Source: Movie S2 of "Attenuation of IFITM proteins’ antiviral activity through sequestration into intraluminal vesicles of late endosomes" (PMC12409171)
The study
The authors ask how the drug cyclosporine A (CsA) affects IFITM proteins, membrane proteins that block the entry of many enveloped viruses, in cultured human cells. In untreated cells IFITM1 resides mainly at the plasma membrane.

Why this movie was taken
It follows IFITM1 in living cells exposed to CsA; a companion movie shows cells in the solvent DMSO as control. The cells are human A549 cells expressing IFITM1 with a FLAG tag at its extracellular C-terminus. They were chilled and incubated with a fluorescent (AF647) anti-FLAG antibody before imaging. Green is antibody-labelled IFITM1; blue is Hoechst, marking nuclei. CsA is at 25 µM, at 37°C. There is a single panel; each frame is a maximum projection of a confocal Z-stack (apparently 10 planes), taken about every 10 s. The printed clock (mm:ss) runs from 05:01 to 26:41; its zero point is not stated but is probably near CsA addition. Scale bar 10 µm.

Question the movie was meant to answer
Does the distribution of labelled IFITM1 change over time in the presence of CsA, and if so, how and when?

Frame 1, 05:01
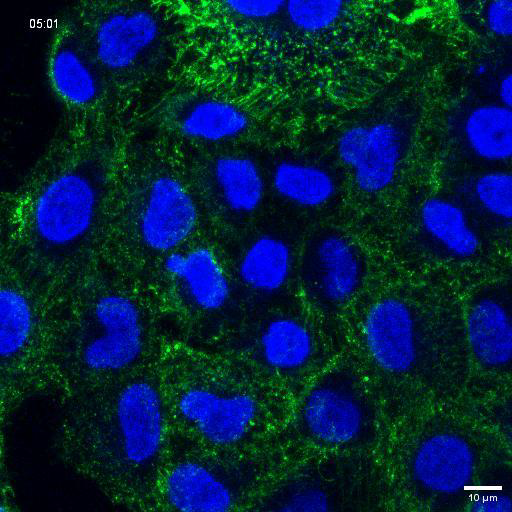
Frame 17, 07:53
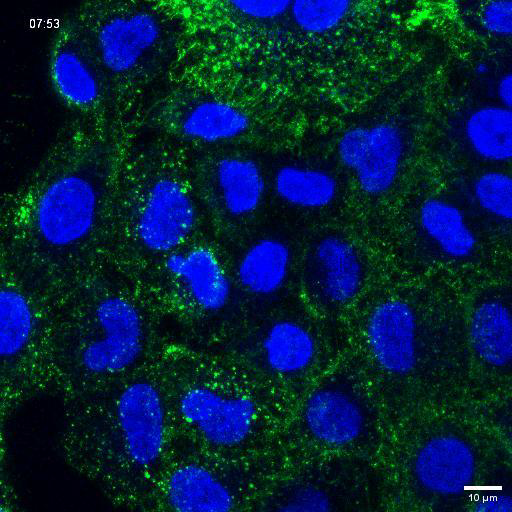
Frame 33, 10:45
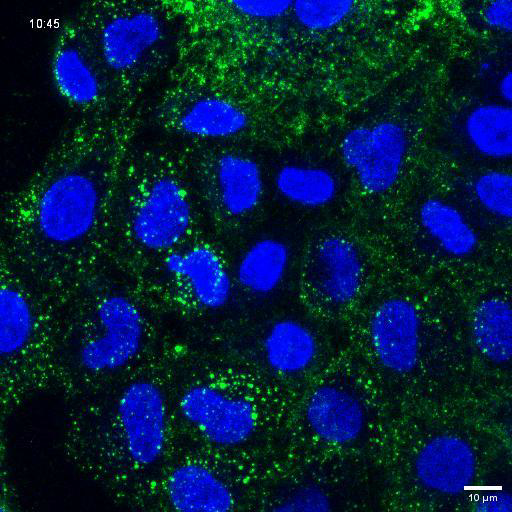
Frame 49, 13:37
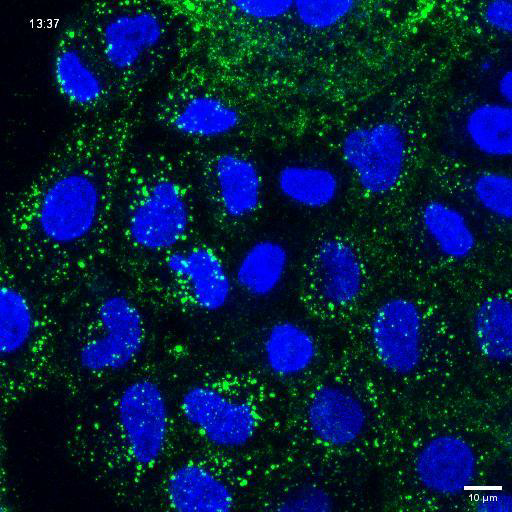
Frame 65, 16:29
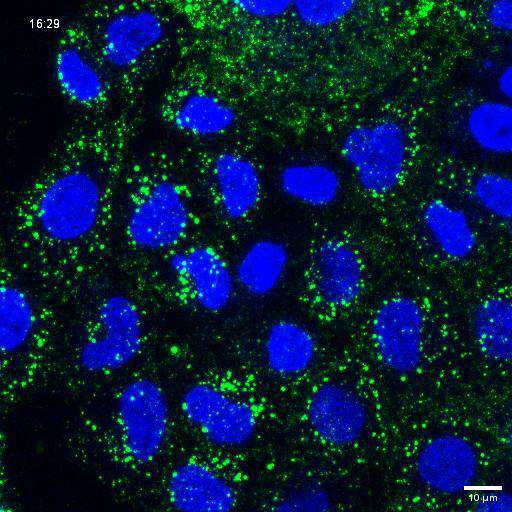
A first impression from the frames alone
IFITM1 in the strongly labelled cell passes through two stages: surface streaks disappear several minutes before puncta dominate. Seen: at 05:01 the label lies in long, roughly parallel streaks and clumps. By about 10:00 to 13:00 most streaks have become a fine mesh or haze. Separate puncta dominate only after about 20:00. Inference: the membrane ridges, microvilli or fibre-associated domains that concentrate IFITM1 may flatten or release it first, with endocytosis following later. CsA might therefore alter surface organisation before uptake. If so, streak loss is not itself a measure of internalisation, and the two steps could be separated experimentally. Known: microvilli and folds brighten surface label in projections, so a loss of topography alone could produce the first step. In smaller cells the two stages may overlap too closely to be seen.

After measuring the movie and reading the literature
Surface streaks fade before dots in one cell
In one bright cell exposed to cyclosporine A, fine lines of a surface-labelled antiviral protein were lost within about six minutes of filming, and most of the bright dots in that cell appeared several minutes later; whether the protein was still on the surface in between could not be tested.

What could not be tested comes first: there is no membrane or actin marker, no surface quench, no raw Z-plane, one CsA movie, and one large bright cell (1 of 1). The cause of the streak loss is therefore untested.

IFITM1 sits in the plasma membrane, and protrusions or ridges hold more membrane per pixel, so they can show as bright lines in a projection (established knowledge). In the top cell such lines are lost early. In boxes clear of the neighbouring cell, line order falls from 0.55 to 0.06 on the left and 0.45 to 0.15 on the right between 5.4 and 10.9 min. In those boxes bright puncta rise mostly later: 8.8, 9.0 and 13.8 on the left at 5.4, 13.8 and 26.3 min, and 1.8, 3.2 and 8.2 on the right. Counts are small. Over the whole cell, half of the puncta gain falls at 15-20 min. Focus, saturation and bleaching do not account for this.

Several measurements go against a clean two-stage reading. The tile-bootstrap lag is 9.9 min, but its range (-4.9 to 17.5) includes zero. A fall in fine contrast before the rise, which I first took as an even stage, comes from the clumped upper core; the streak zones show none. Taken as one unit the core dips only 7%, close to the range of DMSO cells. The lower lamella gains puncta by 10.9 min. None of 19 other CsA cells passes through a smoother stage at 10.7-12.2 min, and in their streaked tiles loss and gain coincide.

In the DMSO movie line order is down by 15% or more in 3 of 19 cells at 10.9 min, against 12 of 19 other CsA cells, but 9 of 19 DMSO cells reach that by the end. Streak weakening is thus faster with CsA here, not unique to it, and the DMSO field is a looser island.

A surface rearrangement and uptake into unresolved vesicles remain about equally likely. Uptake is EIPA-sensitive and little affected by Dynasore, so a dynamin block would be a poor test; a membrane dye with surface quench would be better.

The paper reports the net move and puncta at 10-20 min. Figs 2, 4, S9, S11 and S14, which I opened, show no streak stage. CsA depolymerises F-actin in kidney cells after 24 h; a minutes-scale effect on protrusions was not found. What is left as new is the order of events in one cell.

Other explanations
1. Uptake into vesicles too small or dim to resolve, which later merge into bright puncta (about 40%). FOR: dimmer puncta rise earlier (half-gain 15.4 min at threshold 15 against 19.7 at 45); fine granular mesh; no contrast dip in the streak zones; the paper shows uptake to late endosomes. AGAINST: no direct sight of vesicles. Untested.
2. One process, slower in a large, highly expressing cell (about 20%). FOR: other CsA cells show loss and gain together (lag -0.9 min, -5.3 to 1.5) and the big-cell lag includes zero. AGAINST: in the inner boxes streak order is mostly gone at 10.9 min while bright puncta have made only about a fifth to a third of their gain.
3. Focus, bleaching or display (under 5%): checks.
4. Handling, warming or antibody cross-linking: DMSO cells had the same handling, and most keep streaks at 10.9 min, but 9 of 19 weaken by the end, and that field is a looser island with longer streaks, so the match is imperfect.
5. Streaks moving out of fixed boxes: unsigned anisotropy also falls, which makes this unlikely to be all of it.

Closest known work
Nearest: PMC12409171 (source, opened, passages). Same movie and net move from surface to puncta at 10-20 min. Left as new: the order, streaks first and most bright puncta later, in one cell.
PMC10296495 (opened, passages): CsA relocates IFITM1 and IFITM3 in fixed A549 cells within 15-45 min, IFITM1 somewhat slower; no surface-texture stage in the passages read.
PMC6996406 (opened, passages): CsA 5 uM for 24 h depolymerises F-actin in kidney cells, cyclophilin-dependent. A plausible route; differs in cell, dose, time, and has no IFITM.
PMC13098200 (opened, passages): CsA moves IFITM3 to intraluminal vesicles; how CsA moves IFITM1/3 is said not to be understood.
PMC11710239 (abstract opening only): cross-linking a surface protein leads to macropinocytosis.
PMC12154975 (preprint of source, abstract opening only). Searches on CsA with microvilli, ruffles or actin and on IFITM1 in protrusions gave no closer match.

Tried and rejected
Contrast dip as proof of a smoother stage in the streaks: rejected, it is in the clumped core, not the streak zones, and small at cell level. Hessian ridge energy: spots also raise it. Strict roundness threshold: too few counts. Frame correlation of fine structure: noisy; the big upper area stays correlated until about 13 min, which does not support an abrupt surface change there. Puncta half-gain in DMSO: no net gain, so uninformative. Focus, bleaching and saturation do not explain the result.

